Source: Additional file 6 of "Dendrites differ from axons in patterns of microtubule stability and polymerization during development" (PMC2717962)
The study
The authors compare microtubule stability and polymerization in axons and dendrites of rat hippocampal neurons (embryonic day 18) developing in culture, using immunostaining of fixed cells and live imaging of EB1-GFP.

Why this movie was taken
It is one of a set of live recordings of neurons at different ages and in different regions. This one shows the distal region of an axon and its growth cone at 15 days in vitro, from the same cell as another recording of the middle of the axon. The neuron expresses EB1-GFP (single channel, shown in grey), which binds the plus-ends of growing microtubules; a growing end appears as a small bright moving spot ("comet") over diffuse low-level fluorescence. No drug treatment is mentioned. Single panel, single focal plane, widefield fluorescence, 40x or 63x objective. The file has 16 frames; the frame interval, duration and scale of this movie are not stated, nor is the orientation of the axon in the field.

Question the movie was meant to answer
Where, and in which direction, do microtubules polymerize in the distal axon and growth cone of a neuron at this age?

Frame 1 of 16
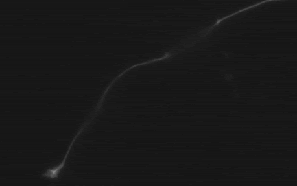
The distal axon of this hippocampal neuron ends in a growth cone, most likely the widened, brightest end with short tapering extensions, and the thin shaft leading away from it runs out of the field toward the cell body. In axons generally, the shaft is packed with microtubules whose plus-ends mostly point toward the tip. Many are long-lived, while dynamic ends grow, stall and shrink, and some probe the growth cone, where they can support advance or turning. EB1 recognises the cap of a growing end and leaves when growth stops, so an EB1-GFP comet marks where a microtubule is polymerizing, and its travel gives the direction. The experiment asks whether, at 15 days, assembly is still going on along the shaft, in the growth cone or both, and whether it runs tipward.

At this moment the axon is continuous with a compact growth cone, and EB1-GFP is mostly diffuse along the shaft. No distinct comet stands out there. The stronger signal in the growth cone could be a concentration of growing ends, or simply more cytoplasm in a thicker structure; one frame cannot separate these. The faint, blurred stretches of shaft probably lie out of focus, so their dimness does not show less polymerization.

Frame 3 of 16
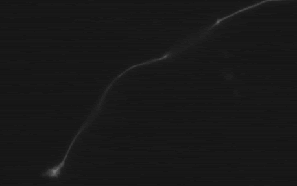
The distal axon neither advances nor retracts visibly over these frames: the growth cone keeps its position and its connection to the shaft. One local change appears along the shaft: at the attached point about midway along it, the slightly bright thickening gains a little EB1-GFP by frame 3. That is too little to tell a growing microtubule end from a thickening coming into focus, so no direction of polymerization can be read yet. Elsewhere the shaft shows no distinct spot, which does not mean assembly has stopped there. A few short-lived caps could be hidden in the diffuse, unbound EB1-GFP, and with an unknown interval a comet could appear and vanish between frames.

Inside the growth cone the EB1-GFP pattern shifts slightly while staying brightest at the centre. This could be growing ends turning over among the microtubules that enter from the shaft, or just small changes in the cone's shape or focus. The blurred shaft stretches waver a little between sharper segments that stay put, as would a neurite held at a few attachment points and loose between them, so brightness changes there are weak evidence about microtubules.

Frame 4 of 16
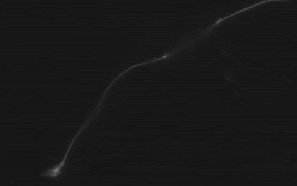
EB1-GFP has become concentrated in a small spot on the shaft, at the attached point about midway between the growth cone and where the axon leaves the field. One frame earlier this point was only a slightly bright thickening; now the spot is compact and sits marginally nearer the growth cone. It is the first candidate for a growing microtubule end along this shaft. If it is one, an EB1 cap has assembled there or has just emerged from the blurred stretch behind it, and the slight shift would fit tipward growth. A small swelling coming into sharper focus would look the same, so the spot must travel along the axon in later frames to count as polymerization.

The growth cone holds its position, and its EB1-GFP rearranges only slightly around the bright centre, without a traceable comet. The axon is therefore not visibly extending, although microtubules could still be turning over within it.

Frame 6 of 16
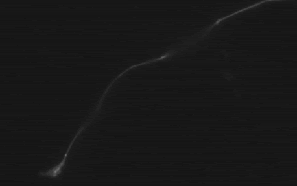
A second candidate growing end appears on the distal axon: EB1-GFP gathers just behind the growth cone, where the shaft was smooth at frame 4. The spot is faint at frame 5 and brighter at frame 6, with a shift toward the cone too small to count as travel. The shaft here is sharply focused both before and after, so the spot probably formed in place, as when a microtubule begins or resumes growth. A cargo stopping there would still look similar.

The mid-shaft candidate keeps moving tipward to frame 5, where it is brightest, and then holds its place at frame 6 while it dims and spreads into a short streak. Since frame 3 it has moved by roughly its own width, the first real displacement along this axon. A growing end that has slowed fits this, but the stretch behind it is loose and blurred, so a shifting focus edge or a sliding swelling could also do it.

The growth cone stays in place, but its EB1-GFP is now drawn out in line with the shaft, and its brightest point lies slightly farther from the shaft than at frame 4. Microtubules entering from the shaft probably underlie this, though the cone may just have changed shape.

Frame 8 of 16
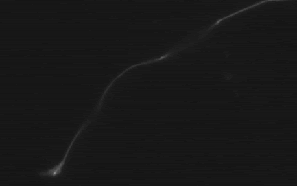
The EB1-GFP spot just behind the growth cone moves slightly nearer the cone at frame 7 while it dims, and by frame 8 it has faded almost into the sharply focused shaft. Its total shift since frame 5 is tipward but small. This suits a microtubule that grew briefly and then largely lost its EB1 cap by pausing or starting to shrink; a lasting varicosity would have stayed bright.

Within the growth cone, whose body keeps its place, EB1-GFP condenses from a streak into a compact spot. Since frame 4 the brightest point has moved step by step away from the shaft, at about the pace of the spots on the shaft, and now lies toward the cone's far edge. One or more microtubule ends may have grown forward through the cone, although a change in cone shape or thickness could also move the peak.

The mid-shaft spot barely moves between frames 6 and 8, but it keeps the ground it gained toward the cone and does not return to where it began. A growing end that has slowed or paused explains this at least as well as a swelling.

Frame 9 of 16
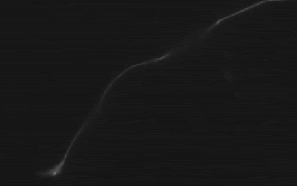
The mid-shaft microtubule end, if it is one, seems to be pausing: the spot has hardly moved since frame 5, and at frame 9 it loses much of its compact EB1-GFP peak, with signal spread more evenly along the attached segment. In purified systems EB signal at a microtubule end rises and falls with the assembly rate (PMC6398475), so a weak, stationary spot is what slowed growth would give. A small focus change over the same segment would look similar.

In the short stretch of shaft just behind the growth cone, EB1-GFP shows a very faint local brightening where the spot faded at frame 8. The same microtubule may be resuming growth, or another may be starting there, but the brightening is barely above the diffuse signal and has not yet shown movement.

The body of the growth cone stays in place, and its compact spot has stopped moving near the far edge, as an end halted at the cone's margin would. The cone is nevertheless reshaping: its body is slimmer than at frame 1, and a thin process at the leading side has become longer. EB1-GFP in the process shows that cytoplasm has entered, not that microtubules have.

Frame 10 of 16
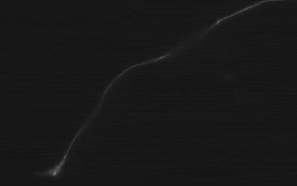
EB1-GFP gathers again in the short stretch of shaft just behind the growth cone: the very faint brightening of frame 9 is now a small distinct spot, and it lies nearer the cone. It lies close to where the frame 6 spot faded, so one microtubule may have paused and resumed growth, or a second may have started from nearly the same place. The shaft around it stays sharply focused, which makes a focus change an unlikely cause. One step is still too little to fix a direction.

At mid-shaft the compact EB1-GFP peak is back, and it has re-formed ahead of its frame 9 position, toward the growth cone. A fixed swelling drifting in and out of focus should return to the same place, so this favours an end that has resumed tipward growth after its pause.

The growth cone's body holds its position with its compact spot near the far edge, while the thin leading process lengthens slightly. The main axon is therefore not visibly extending, but the cone is still exploring with this process.

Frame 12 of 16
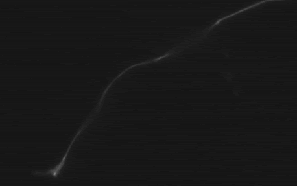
The EB1-GFP spot behind the growth cone is now travelling. It lies nearer the cone at frame 11 and nearer again at frame 12, where it is still present although it blends more with the brighter entrance to the cone. Since frame 9 it has moved by about its own width, always tipward, while faint fixed features of the shaft have not moved. This is the behaviour expected of a microtubule plus-end growing into the cone, and it makes a paused cargo or a thickening moving through focus less likely.

At mid-shaft the spot also steps toward the growth cone at each of these frames, at nearly the same pace, although its signal is spread into a short streak. Its motion has been tipward or paused since frame 3, not back and forth, so a growing end now fits better than a fixed swelling. Its weak, spread signal could mean slower assembly or a slight loss of focus.

The growth cone keeps its compact spot near the far edge, and its thin leading process is clearly longer than at frame 10. The cone is remodelling at its edge although its body does not advance.

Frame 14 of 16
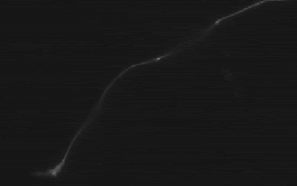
The mid-shaft microtubule end appears to be growing strongly: EB1-GFP condenses by frame 13 into a compact spot that is bright at frame 14 and lies nearer the growth cone than at frame 12. A larger EB1 cap on a faster-growing end would give this, though sharper focus may add to the brightness. The loose stretch behind it also shifts a little, so a moving focus edge cannot be fully excluded here.

The spot behind the growth cone has not vanished. It continues tipward and at frames 13 and 14 lies where the shaft widens into the cone, fainter against the brighter cytoplasm. A microtubule is therefore probably growing from the shaft into the cone.

The attachment point closer to the cell body also becomes more compact at frame 14, with a slight tipward shift of its peak. It could be another growing end leaving that point, but it has been stationary until now and one frame is too little to say.

Within the growth cone, the compact spot near the far edge becomes weaker and more spread out, as if ends halted there had lost their EB1. The thin leading process persists.

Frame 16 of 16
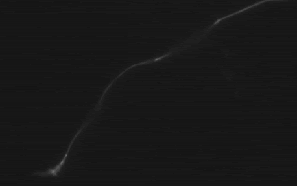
Microtubule growth into the growth cone continues: the EB1-GFP spot followed since frame 9 brightens at frame 15 at the neck of the cone and advances slightly by frame 16, drawn out along the entering shaft. Its run from the shaft into the neck covers several times its own width, always tipward. At frame 16 a second compact spot appears behind it, at almost the same place where spots appeared at frames 5 and 9. Both spots are present together, so the new one is not the first moving back toward the cell body. More probably another microtubule has started or resumed growth from this place.

The mid-shaft spot also advances at frames 15 and 16, its signal lengthening toward the cone. The attachment point nearer the cell body, which shifted slightly tipward at frames 14 and 15, is back near its original place, so no lasting run has left it.

The body of the growth cone has not advanced over the recording, although it has slimmed and put out a thin leading process. Tipward polymerization here accompanies remodelling of the cone without visible advance of the whole tip.

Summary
In an axon, microtubules extend by adding tubulin at their plus-ends; EB1 binds each growing end and leaves when growth stops, so a travelling EB1-GFP spot shows where and which way a microtubule polymerizes. Times are frame numbers, because the interval is unstated.

At frame 1 this axon has mostly diffuse EB1-GFP and a compact, brighter growth cone. A spot forms at the mid-shaft attachment point by frames 3–4, moves tipward, nearly pauses over frames 5–9 while it weakens, then moves tipward again to frame 16. Just behind the cone, a spot appears at frame 5, moves slightly tipward and fades by frame 8. From frame 9 a spot in the same place makes a continuous run into the neck of the cone, and at frame 16 another appears where it started. Inside the cone the brightest point moves away from the shaft over frames 4–8, halts near the far edge and weakens from about frame 13. The cone body slims and puts out a thin leading process, but does not advance. The assembly therefore probably serves turnover and remodelling more than elongation over this time.

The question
Microtubules polymerize tipward in the distal axon and into the growth cone. The clearest case is the spot running from just behind the cone into its neck (frames 9–16). The mid-shaft spot is the second (frames 3–16), with a pause; both move at a similar pace while faint features of the shaft between them stay fixed. No spot makes a run toward the cell body. In the companion recording of the middle of this axon, the clearest comet also runs tipward. This agrees with the uniformly plus-end-out microtubules known in mature axons (PMC12718633). Growing ends are few: only two shaft sites show runs, although the blurred stretches could hide others. Inside the cone, one peak moves forward and stops, but individual ends are not resolved. No speed can be given without a scale and interval.

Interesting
1. Spots appear three times (frames 5, 9, 16) at nearly the same place just behind the cone. A paused microtubule end may resume growth there, or new ones may start, perhaps at stable ends. The shaft there stays in focus, so confidence in the repeated site is moderate to high; its cause is a guess. Faster imaging, then staining for stable tubulin in the same axon, would test it.

2. The mid-shaft spot pauses and weakens, then moves on and brightens. EB signal in purified systems correlates with assembly rate (PMC6398475), so one end may be slowing and resuming, or two ends may follow one another. Confidence in the tipward motion is high, in its being a growing end moderate, because the loose stretch behind it shifts and a moving focus edge, sliding swelling or cargo could imitate it. A volume marker, a vesicle marker and low-dose nocodazole, which should remove comets but spare a swelling, would separate these.

3. The cone lengthens a thin process from about frame 5 to frame 12 while its body slims and stays in place. It may be paused and exploring. Confidence in the lengthening is high; microtubule entry into the process is a guess, because no spot can be followed into it. Longer imaging with actin and tubulin markers would show whether entry precedes turning or advance.

